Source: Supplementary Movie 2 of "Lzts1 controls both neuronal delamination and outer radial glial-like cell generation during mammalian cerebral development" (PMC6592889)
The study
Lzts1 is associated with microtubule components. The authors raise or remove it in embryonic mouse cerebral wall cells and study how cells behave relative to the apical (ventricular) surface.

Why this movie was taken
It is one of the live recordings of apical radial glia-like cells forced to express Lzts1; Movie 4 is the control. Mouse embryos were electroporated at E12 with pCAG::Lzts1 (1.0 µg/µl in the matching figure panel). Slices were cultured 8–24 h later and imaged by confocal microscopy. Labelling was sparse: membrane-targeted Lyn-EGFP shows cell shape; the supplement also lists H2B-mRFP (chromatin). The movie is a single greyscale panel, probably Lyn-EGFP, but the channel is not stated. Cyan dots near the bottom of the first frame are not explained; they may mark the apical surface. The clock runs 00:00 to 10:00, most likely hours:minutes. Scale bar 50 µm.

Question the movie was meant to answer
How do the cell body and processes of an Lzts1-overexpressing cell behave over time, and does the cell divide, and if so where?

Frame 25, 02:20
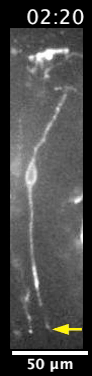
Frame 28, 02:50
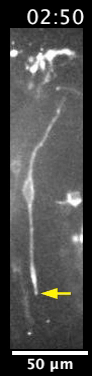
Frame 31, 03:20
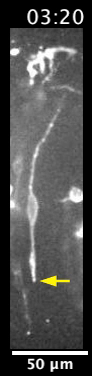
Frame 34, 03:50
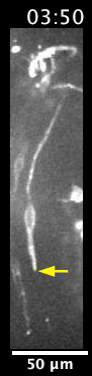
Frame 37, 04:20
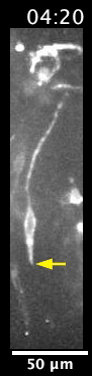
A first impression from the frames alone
Soma keeps moving apically after apparent detachment, and moves faster as the thread is lost. From the notes, the soma advances only about 6 µm in the 50 minutes before 02:20. It then advances about 10 µm and 11 µm in the next two 30-minute intervals, roughly a threefold rise that coincides with loss of the distal thread. At 03:20-03:50 the soma and the blunt tip approach each other by about 7 µm each, as two ends of a shortening element would. Apical nuclear return is usually attributed to dynein on microtubules in an anchored process. The inference here is that the surface anchor is not needed, and that release may allow the whole apical process to contract and pull soma and tip together. The alternative is unchanged motor-driven nuclear transport alongside an independent tip retraction. One cell at 10-minute sampling cannot separate these.

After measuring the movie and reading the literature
Cell body keeps descending after foot apparently detaches
In one brain stem-like cell whose visible hold on the ventricle surface was lost, the cell body moved about 28 µm further toward that surface, but the speed-up at that moment followed a lull after an earlier fast phase, and two attached cells in other movies moved at least as fast.

Untested first: there is one Type B cell, with no z-stack, laser cut, or motor or myosin reporter. The cause, and complete detachment, cannot be settled here.

Neural progenitors normally bring the nucleus to the ventricular surface before dividing, through a process fixed to that surface. This Lzts1-expressing cell appears to lose that hold before mitosis. The first reader saw its soma keep descending, about threefold faster as the thread vanished, and proposed that release lets the process contract.

The observation holds in 1 of 1 such cell. Frames 11-71 are distinct and free of axial drift. The soma advanced 7-8 µm in the 50 minutes before 02:20 and 10-11 µm in each of the next two half-hours, a 2.1- to 2.6-fold rise that survives simulated tracking noise. The thread's ridge signal, clear in frames 17-26, is at background from frame 27. After frame 26 the soma travelled about 28 µm more, or 16 µm counting from frame 29.

The interpretation is only partly supported. The slow baseline was a lull. An earlier half-hour reached 8.6 or 10.6 µm, against 13.2 or 11.4 later; one track makes the later burst faster, the other cannot separate them. Attached cells moved as fast or faster: one control at 20-26 µm and one Type C cell at 17-27 µm per 30 minutes. In Movie 1 a process detached and shortened while the soma drifted basally, although that cell was non-mitotic and at a higher dose.

Some measurements cut against my reading. The fast phase begins within 10-20 minutes of thread loss. Part of the thread was undetectable at frames 14-19 while its distal segment was visible, so a missing signal does not prove detachment, nor is attachment during the earlier burst proven. I also withdraw a claimed recoil: the arrow simply changes target.

My best account, about 70%, is ordinary stop-and-go premitotic movement already in progress, continuing as the tip retracts. Contraction of the freed process remains possible at about 15%.

Fig. 6b shows the soma lower after the endfoot leaves, but the text passages describe only retraction, basal movement and division. Supplementary Fig. 7 concerns dose only. Nearest in print is PMC2398773, premitotic retraction of the apical contact; PMC11659106 describes ordinary pauses. What remains new is modest: in this one cell, apical movement outlasted visible contact with the surface. Tracking the other Type B cells (23 of 94 at this dose), aligned to thread loss, would test it.

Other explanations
1. Contraction of the freed process pulls soma and tip together (about 15%). For: timing; mutual approach of about 6-7 µm at 03:20-03:50; later burst faster on the nucleus track; Lzts1 activates myosin II in NIH3T3 cells and blebbistatin shortens MST (Fig. 7). Against: soma stops near 04:20 while the tip still creeps basally; two attached cells moved at least as fast; Movie 1's retracting process did not draw its soma down. No myosin test on this movement.

2. Loss of the thread removes a drag or a crowding limit (about 4%). Against: the thread lies ahead of the moving soma. Untested.

3. A dim or out-of-focus thread remains attached (about 8%). For: part of the thread was undetectable at frames 14-19 while a distal segment persisted, so absence of signal is not proof; a spot stays near y 320 px; weak bump in frames 26-28. Against: the distal segment and the ridge both vanish after frames 25-26, and a bright blunt tip then retreats for hours.

4. Tracking error, drift or splice (about 3%). Against: two tracks, a static spot, distinct frames.

CORRECTION: my earlier argument from a tip 'jump' between frames 25 and 26 is withdrawn. The authors' arrow switches from the distal segment to the blunt end; that end was already near y 305-311 px in frames 24-26, so no recoil was measured.

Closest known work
Nearest, PMC2398773 (opened, passages): a mouse basal progenitor retracts its apical contact before mitosis, live (Movie S4; movie not viewed). Same: premitotic retraction, division away from the surface. Left as new: continued apical soma travel after the visible contact is gone, in 1 cell.
PMC11659106 (opened, passages): apical nucleokinesis at E11-E13, about 45 µm in about 155 min at E12, pauses of about 20 min. Same: the stop-and-go movement. Differs: detachment not studied in the passages read. Its speeds are printed in µm/min, but its distances and durations imply µm/h (inference).
PMC7892903 (opened, passages): review; some IPs shed apical processes in G2, then show MST. No apical movement after shedding in the passages read.
PMC5356445 (opened, passages): a zebrafish progenitor detaches, then divides subapically; no soma speeds in the passages read.
PMC2791877 (opened, passages): rapid apical migration in zebrafish retina needs myosin II, which weakens the reader's dynein premise in that system.
PMC4309187, PMC5122735 (opened, passages): mechanics; no soma tracking after detachment in the passages read.
PMC5653239 (not opened; search abstract): abscission with centrosome retention.

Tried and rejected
The blob-filter soma centre was dropped from frame 34 because it slid into the thickened process. Automated tip detection was unreliable at frames 26-27, so the authors' arrows were used. The recoil argument was withdrawn after a check. Drift was rejected. Uniqueness of the acceleration to release was rejected by attached cells, while 'the two bursts are equal' held on only one of two tracks. The fixed-path thread profile was inconclusive in frames 26-28; the ridge scan was clearer, but is blind to part of the thread in frames 14-19. The spot near y 320 px could not be assigned to this cell. Searches returned no title or opening describing apical soma movement after detachment; that is a limited search.

